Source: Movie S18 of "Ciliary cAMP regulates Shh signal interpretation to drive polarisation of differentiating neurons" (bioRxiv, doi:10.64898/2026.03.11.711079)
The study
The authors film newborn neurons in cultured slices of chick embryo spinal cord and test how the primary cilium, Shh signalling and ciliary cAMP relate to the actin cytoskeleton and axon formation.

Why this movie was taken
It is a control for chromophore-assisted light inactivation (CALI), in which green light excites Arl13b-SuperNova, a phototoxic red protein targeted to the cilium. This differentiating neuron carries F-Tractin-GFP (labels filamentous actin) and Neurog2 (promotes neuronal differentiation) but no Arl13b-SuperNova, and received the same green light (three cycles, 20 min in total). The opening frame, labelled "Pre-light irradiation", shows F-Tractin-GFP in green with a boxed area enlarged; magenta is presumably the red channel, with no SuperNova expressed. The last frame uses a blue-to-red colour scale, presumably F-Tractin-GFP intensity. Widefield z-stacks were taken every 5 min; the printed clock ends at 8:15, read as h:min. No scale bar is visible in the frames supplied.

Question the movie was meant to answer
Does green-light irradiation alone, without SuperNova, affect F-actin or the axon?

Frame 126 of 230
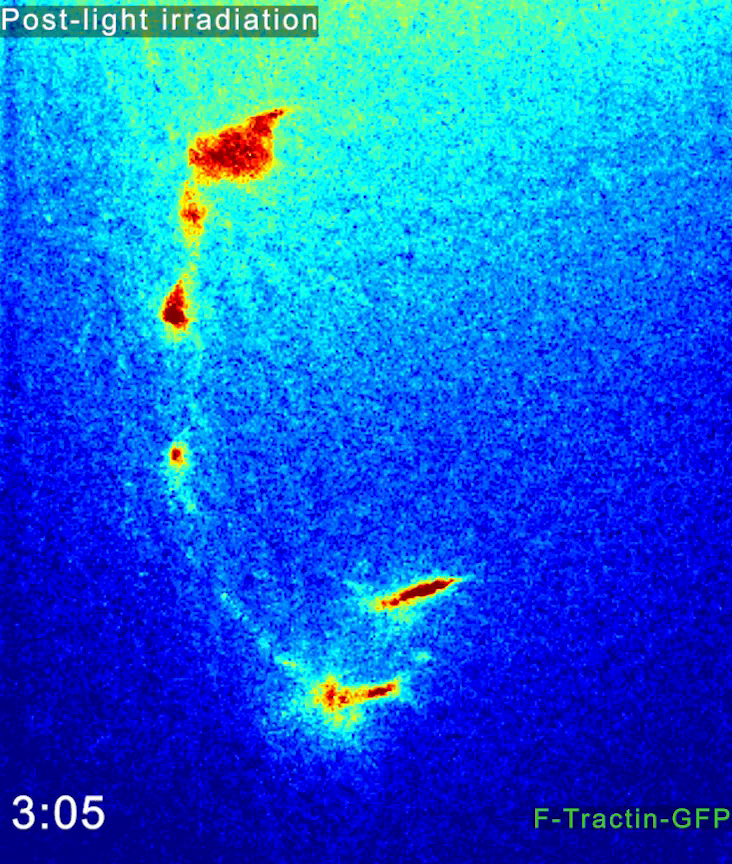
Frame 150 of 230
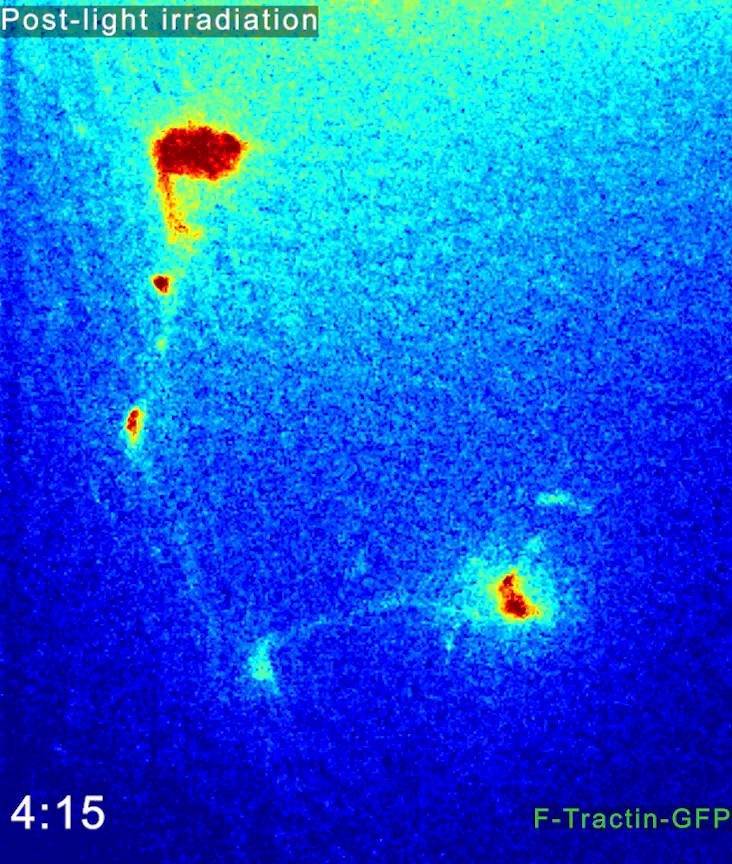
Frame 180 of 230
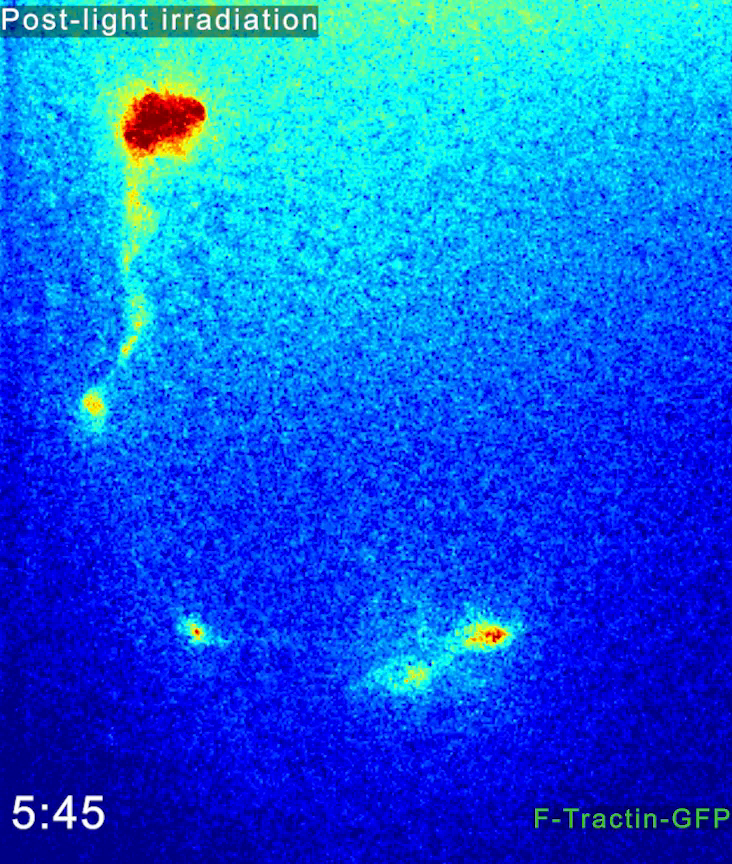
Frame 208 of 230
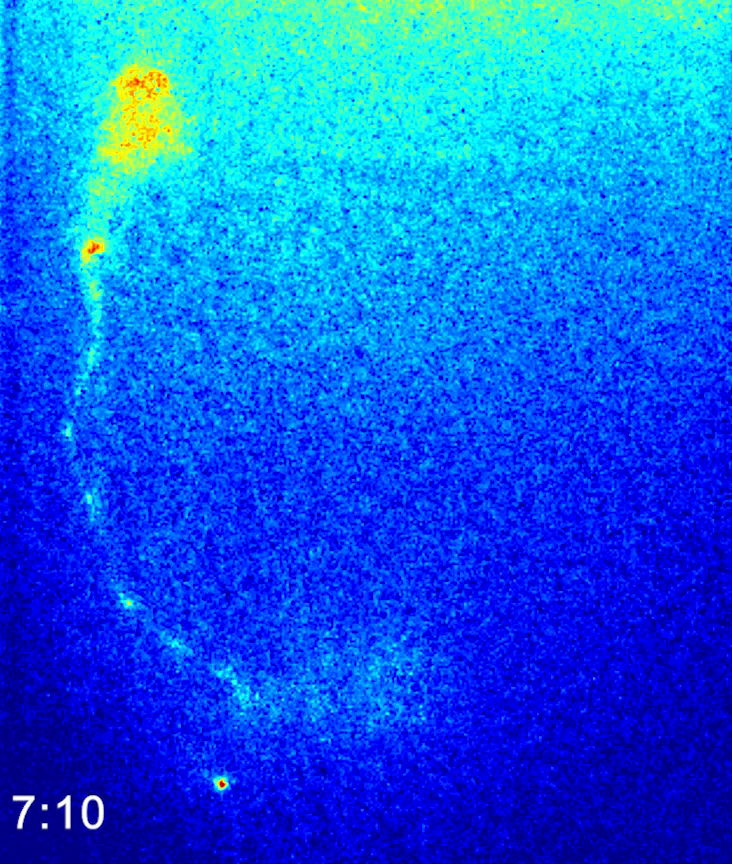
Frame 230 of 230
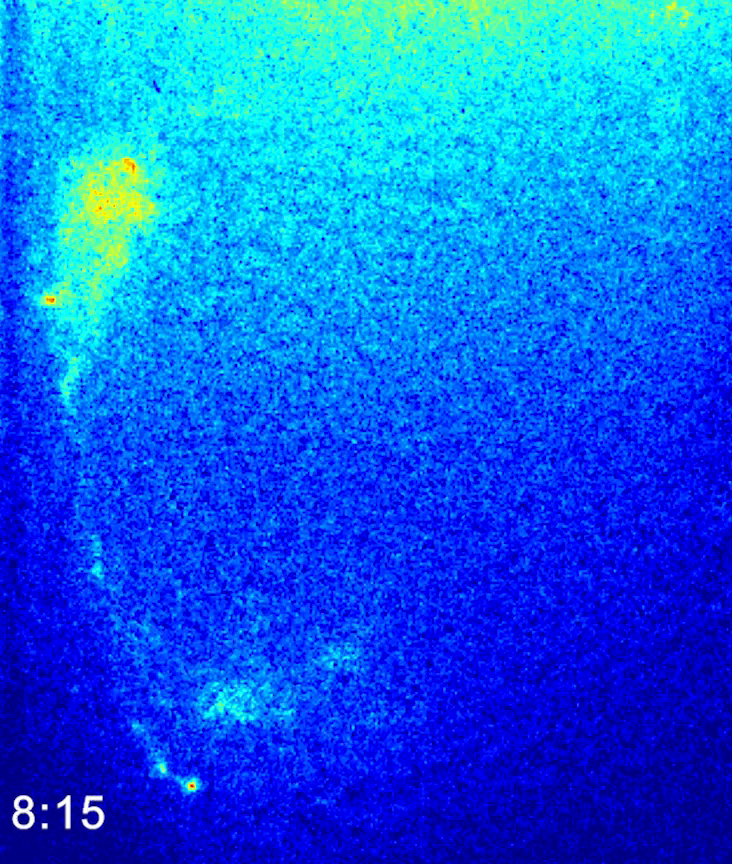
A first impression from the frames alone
A second process appears along roughly the old heading as the redirected growth cone fails. Seen: a labelled spot with a short strand appears by about 6:30, while the growth cone core is weakening. It stays a small, intense point through 8:15, with beads and a strand pointing back toward the axon bend. Actin spots had remained at that bend after the old tip was lost. Inference: the neuron may restart growth near its original direction when the other arm loses support, reversing the earlier competition. The tip is a tight point rather than a fan, so an anchored retraction fibre or another neuron's process also fits.

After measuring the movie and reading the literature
A faint second process with no advancing tip
Late in one control film of a chick spinal-cord neuron, a thin strand with a bright dot really does appear near the axon's old path, but its tip does not advance and the film cannot show which cell it belongs to, so a restarted axon is not supported.

What cannot be tested comes first. Whether the late process belongs to this neuron needs z-planes or a membrane label, and neither is available. The case is one event in one film, and 0 of 5 other movies sampled shows a comparable restart.

The object is real. A compact spot with a short strand emerges in the lower left. Spot signal is at background before 6:05 and 13-32 times noise from 6:50 onward. The strand is above shifted-line controls at 5:50-6:05 and clearly so by 8:00-8:15. It moves, so it is not camera pattern.

Two measurements speak against the proposed restart. The strand is detectable while the redirected growth cone is still at full brightness, so it does not follow the failure. And the tip makes no advance: measured from the axon bend, its horizontal offset falls from 75 to 59 pixels between 6:20 and 8:00, at almost constant height. It never forms a fan. The cone itself does not simply fail: it is drawn back, flares at 7:30-7:35 and persists as a diffuse patch, while the soma dims too, so a change of depth remains possible.

Origin is open. Early on, the strand points roughly to the bend; late, it runs roughly parallel to the axon. No gap exceeds the shifted-line controls. A second, noise-matched test went against my first reading: faint gap signal exceeds its null in 2 of 3 bend windows. The visible strand also lengthens toward the axon late on. A connection is therefore unresolved rather than absent. Faint ridges in this area before 5:45 exceed or tie the noise-matched null in 8 of 9 windows, but they shift in position and angle, and static camera pattern could contribute.

I still lean to another labelled process on the same route (about 42%), narrowly ahead of a remnant of this neuron's own lost lower arm (about 33%). Regrowth is about 14%. S19 and S22 show process-like signal beside the axon, of unknown ownership.

The paper's text, Figure 4 and Figure S4 present this control as normal extension, with panels no later than 2 h; the neuron shown appears, by eye, to be a different one. The nearest paper I opened, PMC8248161, already describes chick commissural growth cones that split and lose one arm, and retraction with re-extension. Nothing beyond that is established here. Seen: spot, strand, no tip advance. Untested: ownership, cause and mechanism.

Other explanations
(1) Remnant or anchored fibre of this neuron's lost lower arm, about 33%. FOR: that arm withdrew from nearby at about 3:20-4:15; early pointing to the bend; faint gap signal; no tip advance. Faint ridges in the spot's box exceed or tie the noise-matched null in 8 of 9 windows from 3:00 to 5:40, which would fit a persistent strand. AGAINST: those ridges change position and angle, an unmatched score is equally high at 0:00-2:30, and sign-flipping also cancels residual static pattern; the spot is farther from the bend than that arm's last tip (about 170 vs 120 px, read off). The same early ridges would also fit another cell's process. (2) Regrowth from the bend, as the reader proposed, about 14%. FOR: rough timing and heading, faint gap signal, longer visible strand late. AGAINST: bend-relative tip offset falls from 75 to 59 px, no fan, onset before cone dimming. (3) Side branch or filopodium from the withdrawing cone, about 7%: the 7:15-7:30 bridge is borderline (0.31 vs 0.28), but the strand predates the cone's return. (4) Debris or artefact, about 4%: motion and strand argue against. A depth shift could add to any of these, since soma and cone dim together.

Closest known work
Nearest opened: PMC8248161 (passages read), live imaging of chick dI1 commissural axons. 80 ± 2% of growth cones (116 axons, 4 embryos) transiently split in the floor plate, one arm persisting and the other retracting; after Fzd3 silencing, axons stalled at the exit site show transient retraction and re-extension without a clear change of direction. Same: loss of one of two arms; retraction and re-extension. Different: membrane label, floor plate, and no re-use of a lost arm's heading described in the passages read. Left as new here: nothing established, only one unowned strand near the old heading. Abstract openings only: PMC3549987 (branching by growth-cone bifurcation), PMC3240471 (model of branch competition), PMC7252506 (cilium remodelling in chick newborn neurons).

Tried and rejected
Minimum-cost path from spot to bend: always finds an anchor, null not brightness-matched. First strand filter: early controls contaminated by label or cone. Image correlation for tissue drift: the right-hand region locked to static camera pattern (0 px at r 0.83-0.86), so true tissue drift is unmeasured; I used soma and bend positions. The soma also moves down about 50 px from 6:30 to 8:00 while the spot does not, so they do not move rigidly together. Bend tracking at y 640 was used; at y 560 and 600 it jumped to noise. Unmatched ridge search: not decisive. Noise-matched null: 60 sign-flip draws for the ridge (the printed label says 200) and 6 for the gap; it is blind to residual static pattern. Injected lines show the gap test responds (e.g. amplitude 0.4 gives 0.38-0.56), but amplitudes near 0.1 are hard to tell from nothing. Intensities are inverted display colours with clipping, not raw data.

